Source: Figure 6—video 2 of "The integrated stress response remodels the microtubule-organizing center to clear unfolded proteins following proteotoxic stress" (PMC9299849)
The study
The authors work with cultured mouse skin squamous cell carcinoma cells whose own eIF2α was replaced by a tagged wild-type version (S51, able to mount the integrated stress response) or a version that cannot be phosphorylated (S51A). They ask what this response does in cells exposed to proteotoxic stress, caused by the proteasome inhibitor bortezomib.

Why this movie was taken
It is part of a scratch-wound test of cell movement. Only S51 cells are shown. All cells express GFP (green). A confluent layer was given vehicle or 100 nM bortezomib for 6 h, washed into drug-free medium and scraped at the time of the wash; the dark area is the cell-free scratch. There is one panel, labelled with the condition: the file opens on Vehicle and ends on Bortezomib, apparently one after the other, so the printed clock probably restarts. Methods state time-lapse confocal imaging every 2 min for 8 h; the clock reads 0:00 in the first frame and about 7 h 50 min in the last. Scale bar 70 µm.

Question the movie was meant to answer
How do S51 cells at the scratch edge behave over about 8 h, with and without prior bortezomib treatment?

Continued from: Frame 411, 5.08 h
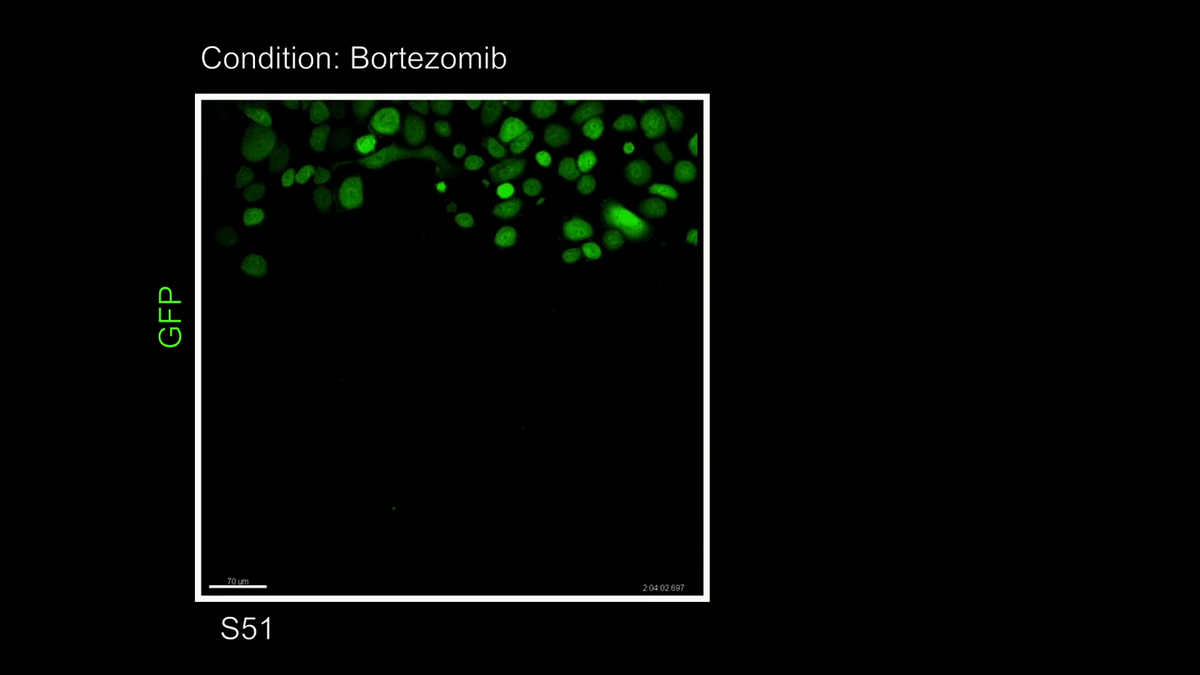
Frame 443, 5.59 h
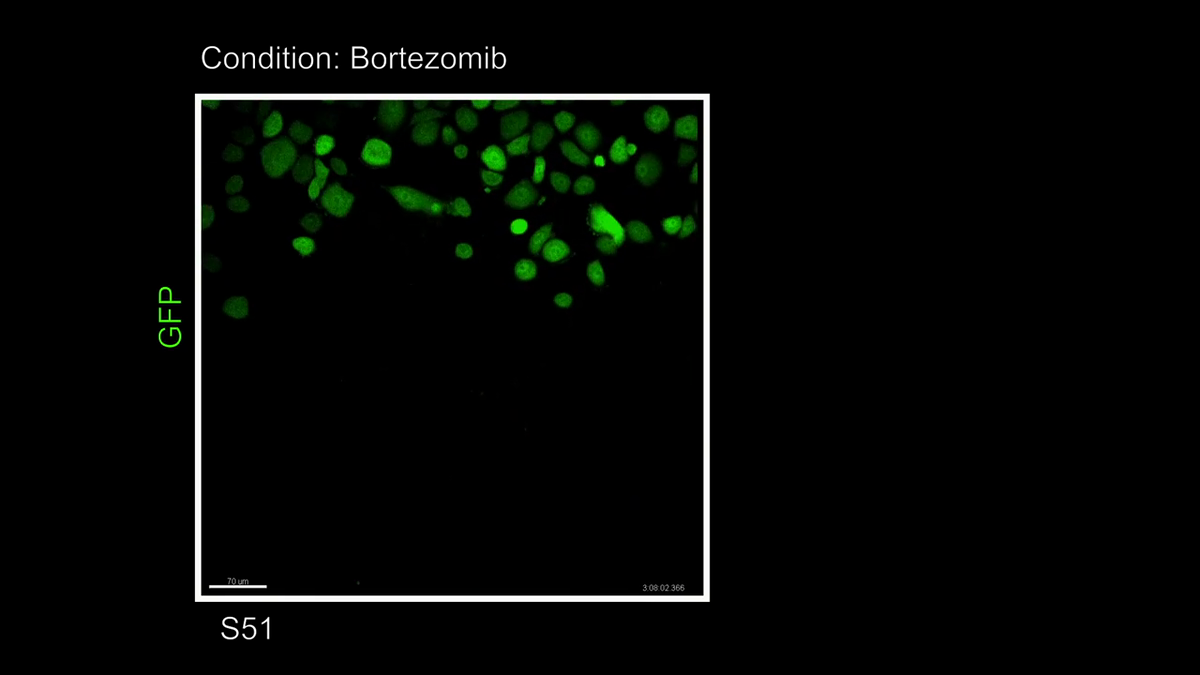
The bortezomib-treated S51 cells are now outpacing the vehicle sheet at a similar clock time. Over 64 min many border cells travel 35-55 µm, whereas much of the vehicle margin gained 20-40 µm between about 2 and 4 h. Several move fairly steadily with gaps between them, suggesting loose cohesion and active crawling. A bright, round cell I listed as possibly dying or mitotic also moves roughly 45 µm alongside its neighbours; it may be crawling or carried by them.

The spindle that had pulled back shortens as its far end retracts, then advances about 50 µm, partly filling the bay; its rear adhesions probably released. It reaches the collapsed cell, whose remnant comes to lie within its outline and shifts with it, while the nearby fragment stays put. This could be engulfment, as epithelial cells can clear corpses, or simple overlap.

Behind the margin, another cell shrinks to less than half its area within about 4 min and becomes a bright, angular body, probably by apoptosis. The speed matches the earlier collapse. Migration and death thus continue together.

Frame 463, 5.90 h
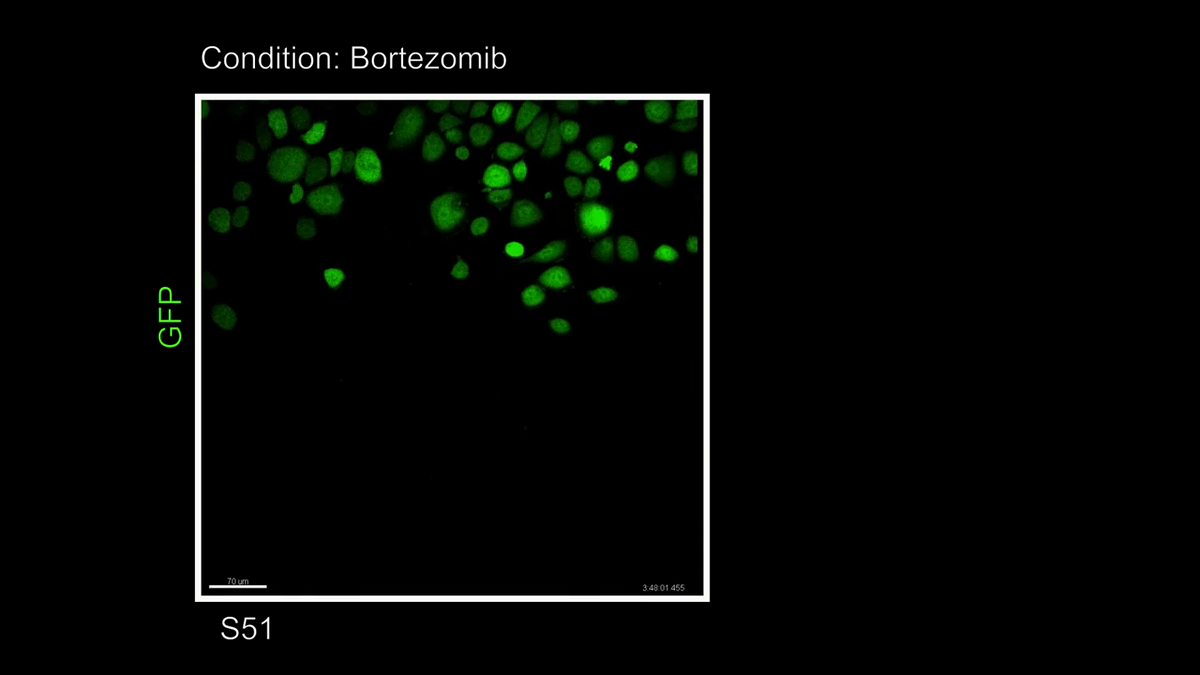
The bortezomib-treated S51 border keeps advancing as a loose group, so the survivors still coordinate protrusion with rear release almost 4 h after washout. Over 40 min several front cells each travel about 30-35 µm into the scratch while keeping gaps between them, and one near the lagging flank covers about 55 µm diagonally. Such rates approach those of the later vehicle escapees, but here much of the front shares them.

The very bright round cell moves about 25 µm, becoming oval and briefly tapered before compacting again, which favours a living, crawling cell over a corpse.

The former spindle pulls in its tail within about 15 min and becomes broad and round. The dead cell's remnant fades into its edge, consistent with engulfment, though it could have left focus. Another bright, elongated border cell retracts and rounds, perhaps from tension loss, stress or approaching mitosis.

Behind the margin, the shrunken angular body becomes more lobed and barely moves as neighbours pass, strengthening the case for apoptosis.

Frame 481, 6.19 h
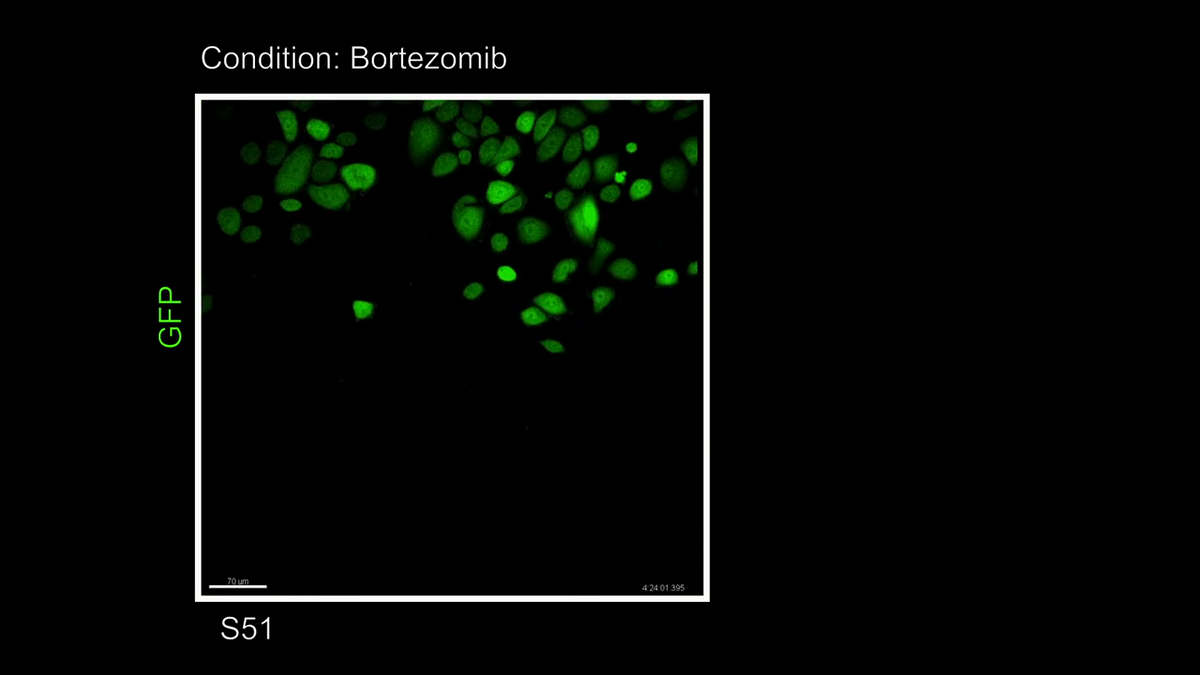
The bortezomib-treated S51 cells keep invading steadily nearly 4.5 h after washout, with no sign of a delayed motility collapse. Over 36 min most cells in the advancing cluster travel about 25-35 µm. A cell without visible neighbours covers some 50 µm diagonally, so sustained persistence does not need cohesion. Direction is less secure: the lone cell that led the other flank from the start turns back by about 15-20 µm and drifts out of view sideways. Invasion is uneven too: the lagging flank gains little, and one front cell repeatedly changes shape but barely advances, as if competing protrusions keep its front-rear axis from stabilising.

The very bright round cell travels another 30 µm, alternating between tapered and oval, which further supports crawling. Another bright, rounded border cell elongates toward the gap without dividing, arguing against imminent mitosis and for respreading or traction. The former spindle develops a dark cleft beneath a GFP-filled rim; this could be a folded protrusion, an overlapping neighbour or a corpse-containing vacuole.

Behind the margin, the lobed, probably apoptotic body drifts about 20 µm toward the gap, probably carried by neighbours. Survivors thus move on despite local death.

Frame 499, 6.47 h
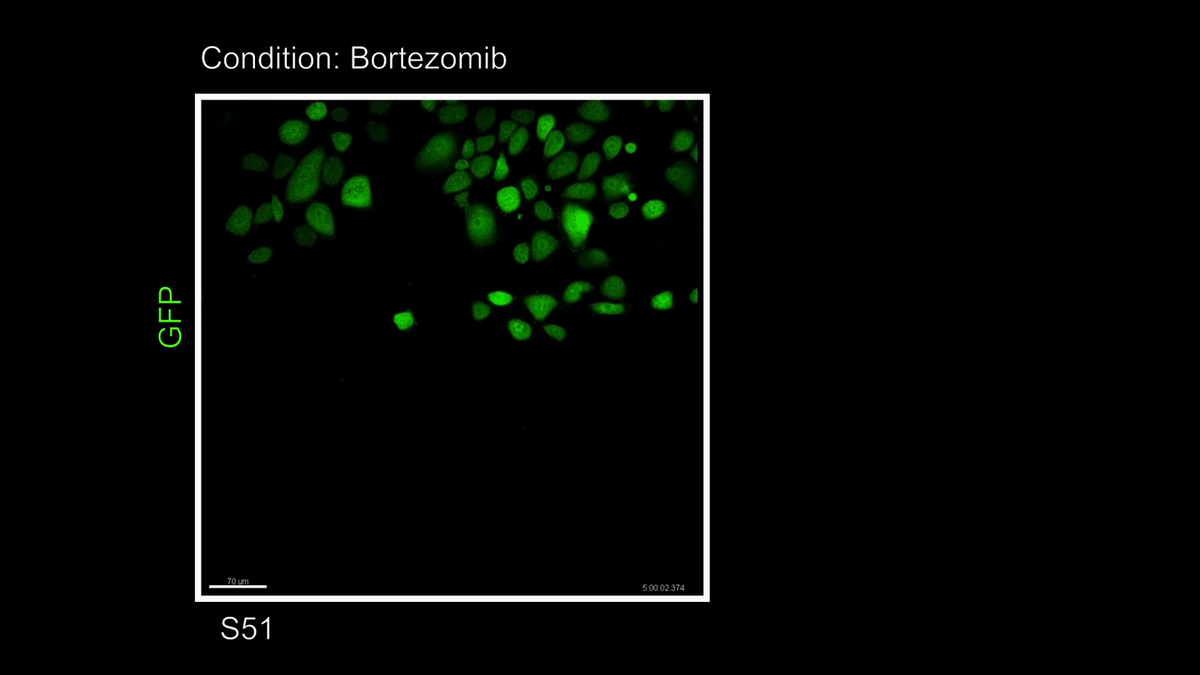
The bortezomib-treated S51 cells are still motile 5 h after washout, but they now hold direction less well. Over 36 min the tip cell steadily reverses by about 15-20 µm while several followers advance 25-30 µm, so the leading cluster levels into a loose band and draws away from much of the sheet. This looks like repolarisation or a pull through unseen contacts, not a motility stall. The solitary cell travels another 50 µm but turns sideways along the scratch, and two touching front cells part, as vehicle cells did. Some cells on the lagging flank now gain 20-30 µm.

The former spindle moves on, and its GFP-filled rim separates as a small irregular body left behind. That weakens my corpse-vacuole suggestion; a shed tail, remnant or overlapping object fits better. Behind the margin, the lobed body breaks into a bright sphere and smaller pieces, strongly supporting apoptosis. Some pieces overlap a neighbour, but engulfment remains unproven.

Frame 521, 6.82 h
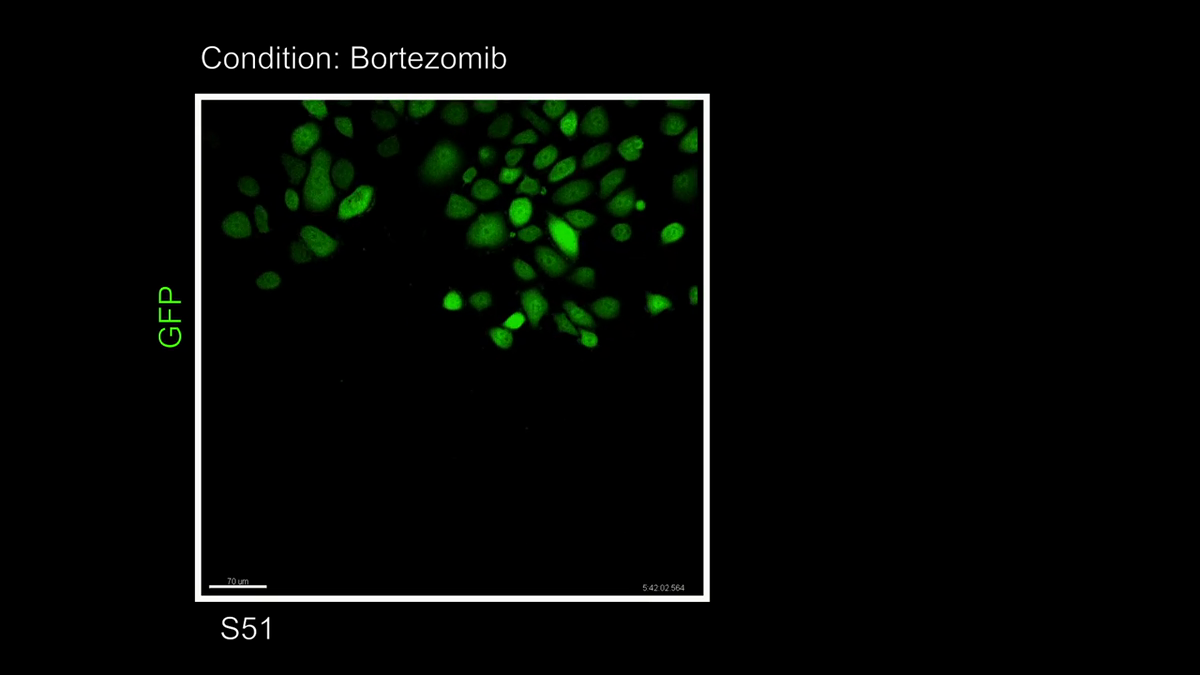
The bortezomib-treated S51 cells remain fully motile nearly 6 h after washout, but the leading band is reorganising more than it is invading. Over 42 min the solitary cell travels about 65 µm at a steady pace, along the scratch and slightly back toward the sheet, until it lies beside the band. Its crawling machinery is therefore intact although it no longer heads into the gap. Chance turning or a cue from its neighbours could bring it back.

Within the band, roles change again. A flank cell moves some 45-50 µm forward and sideways, fastest late, to become a new leader, while the former tip cell backs up a further 10 µm or so and shifts sideways. A bright cell slips about 30 µm forward and presses against another front cell. Behind them, sheet cells gain 20-30 µm and narrow the space I described as opening, so the separation was temporary.

One bright spherical fragment drifts with an adjacent cell, suggesting attachment; engulfment remains unproven.

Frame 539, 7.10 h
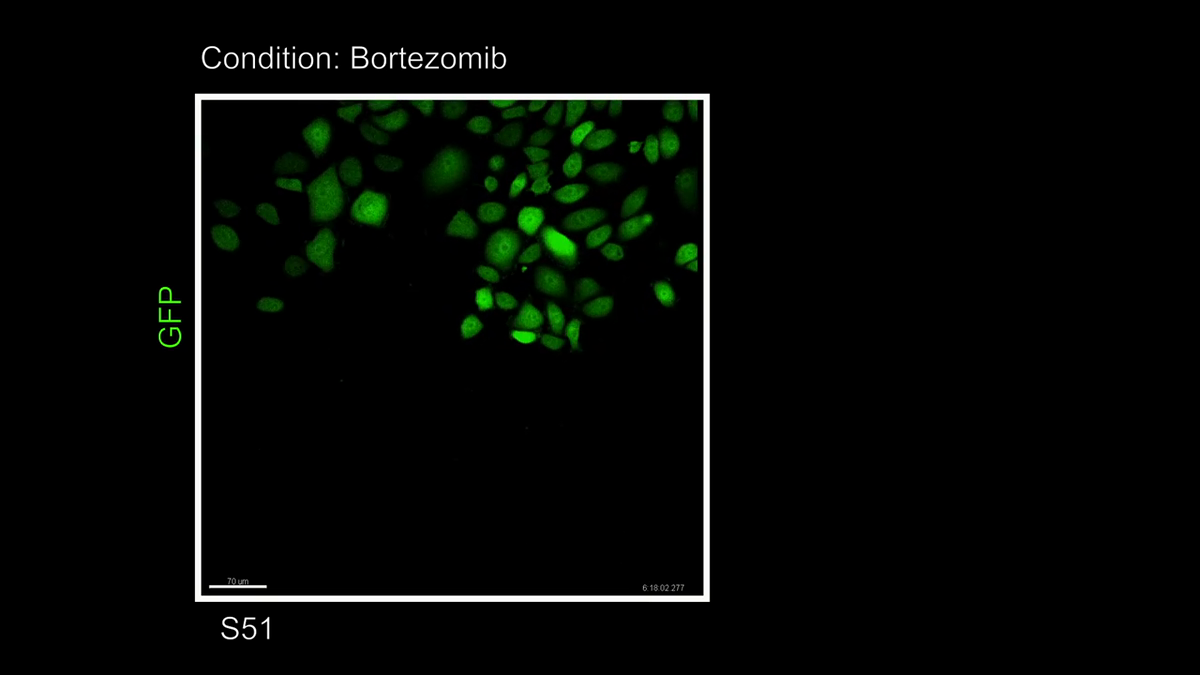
The bortezomib-treated S51 cells are still crawling 6.3 h after washout, but the leading band is compacting more than it invades. Over 36 min its foremost edge barely advances while many sheet cells behind gain about 15-25 µm, nearly reconnecting band and sheet. The bright, once-solitary cell moves roughly 35-40 µm along the scratch and presses against a band cell, which then slips back about 30 µm as a follower takes its place. Contact may redirect protrusion in both cells, but followers are still free to squeeze between them.

The latest leader turns inward and elongates, while the cell that had backed away from the tip heads into the gap again by some 20 µm, so leaders alternate. The front cell touching the very bright one parts from it and travels about 40 µm sideways. The very bright cell flattens into a half-moon against the cell behind it, suggesting compression or adhesion.

Behind the margin, the bright sphere stays at one end of a moving cell, so attachment still fits best. Elsewhere, a small lobed fragment stays put as the cell overlapping it moves off, arguing against engulfment there.

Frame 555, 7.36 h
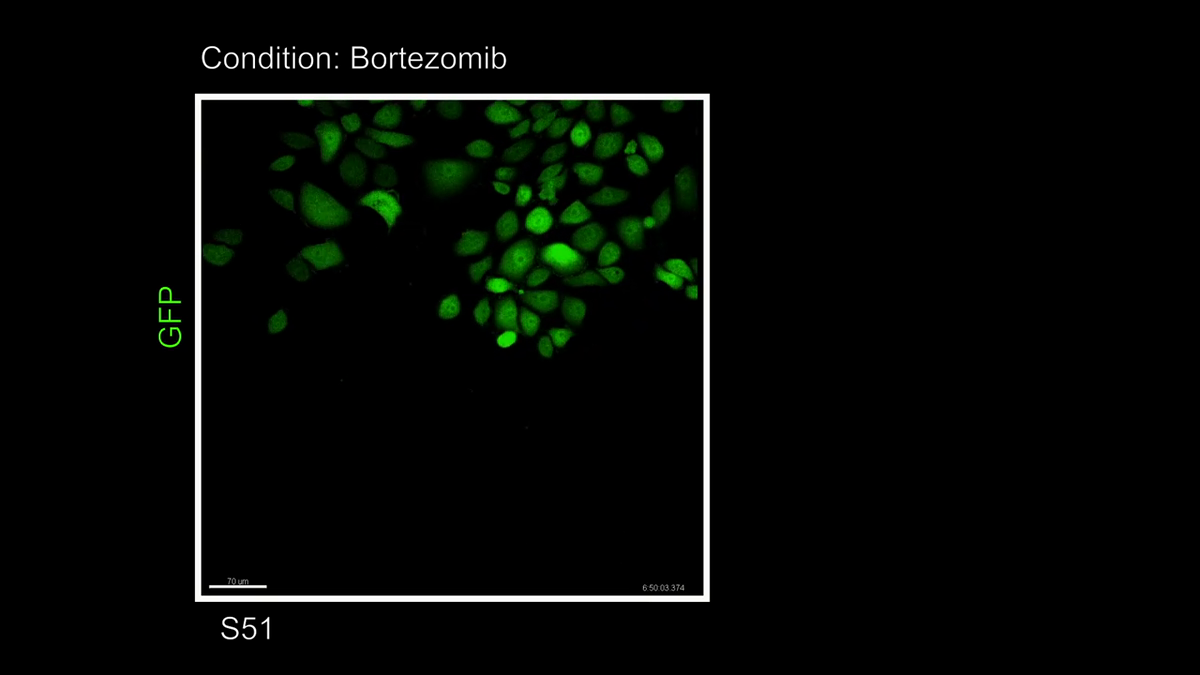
The bortezomib-treated S51 sheet is catching up with its leading band, so invasion continues mainly through followers. Over 32 min several cells behind the band advance about 15-25 µm, while its foremost edge gains only 5-10 µm, and the two are now almost continuous. The leaders are probably losing a common polarity rather than the ability to crawl: one flank cell travels some 35 µm, as far back toward the sheet as along the scratch, until it is isolated, and a bright neighbour tapers, then retreats about 25 µm in among the followers.

The very bright half-moon cell comes free of the cell behind it after about 10 min, shifts some 20 µm sideways and becomes a compact oval. Released adhesion or compression fits its earlier shape changes; mitotic rounding is possible, but no division follows here.

On the lagging flank, a bright polygonal cell draws out corners and then becomes a crescent, suggesting uneven retraction around remaining adhesions or repolarisation. A lone cell there advances about 20 µm.

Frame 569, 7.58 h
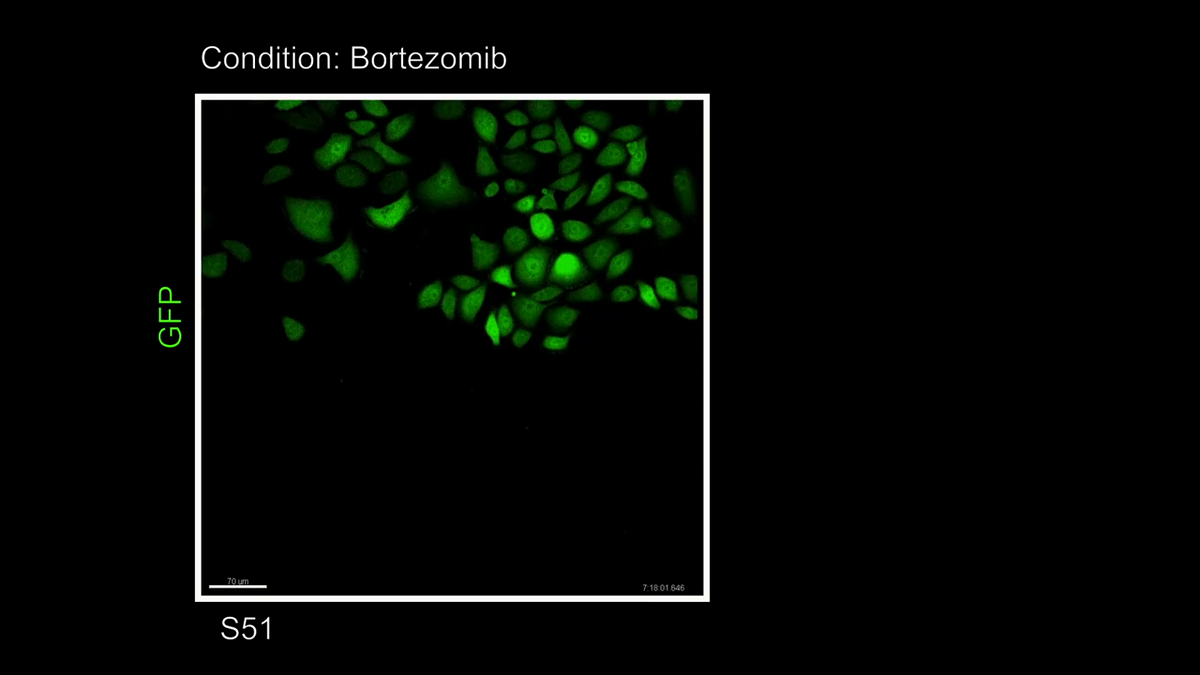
The bortezomib-treated S51 cells are still crawling 7.3 h after washout, but they are now filling out the front sideways more than deepening it. Over 28 min the foremost edge barely advances and one tip cell slips back, while followers gain about 10-20 µm. Four cells on one side of the band move roughly 20-40 µm, mostly along the scratch, into a loose row. A bright cell group on the opposite flank moves some 30 µm forward and inward to line up with the band. Crowding from behind, or open space beside the band, probably steers protrusion sideways.

The very bright oval cell tapers into a spindle within about 10 min, without dividing, so its compact phase was probably weakened spreading and not mitosis. On the lagging flank, a cell draws out points and moves about 25 µm toward the band, consistent with traction against lingering adhesions.

The spherical fragment remains beside its cell. A lobed fragment stays put as a neighbour stretches over it; engulfment is still unproven.

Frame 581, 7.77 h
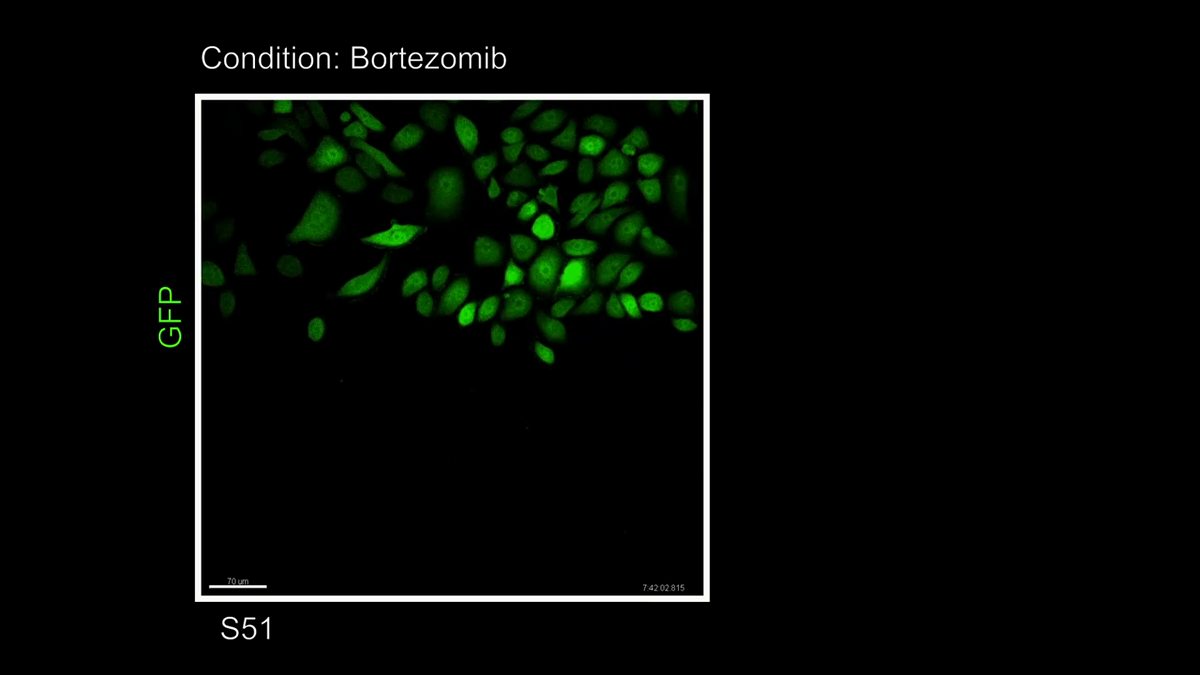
The bortezomib-treated S51 cells remain motile 7.7 h after washout, with no late stall, though little of this movement takes the band deeper into the scratch. Over 24 min the tip cell turns its long axis obliquely toward the gap and gains about 10-12 µm while moving a similar distance sideways. The loose row beside it shifts some 20-30 µm along the scratch, partly backward, probably using free space at its side.

The very bright spindle shortens into a compact oval within about 10 min, slides some 35 µm along with this row, then begins to lengthen, without dividing. It is repeating cycles of spreading and retraction, probably as its adhesions release and re-form.

The lagging flank now converges on the band: one pointed cell draws into a spindle and moves about 30 µm, its bright neighbour elongates and advances similarly, and the lone cell travels some 30 µm toward the row. Open substrate or unseen contacts could steer them. The sphere still travels beside its cell, consistent with attachment.

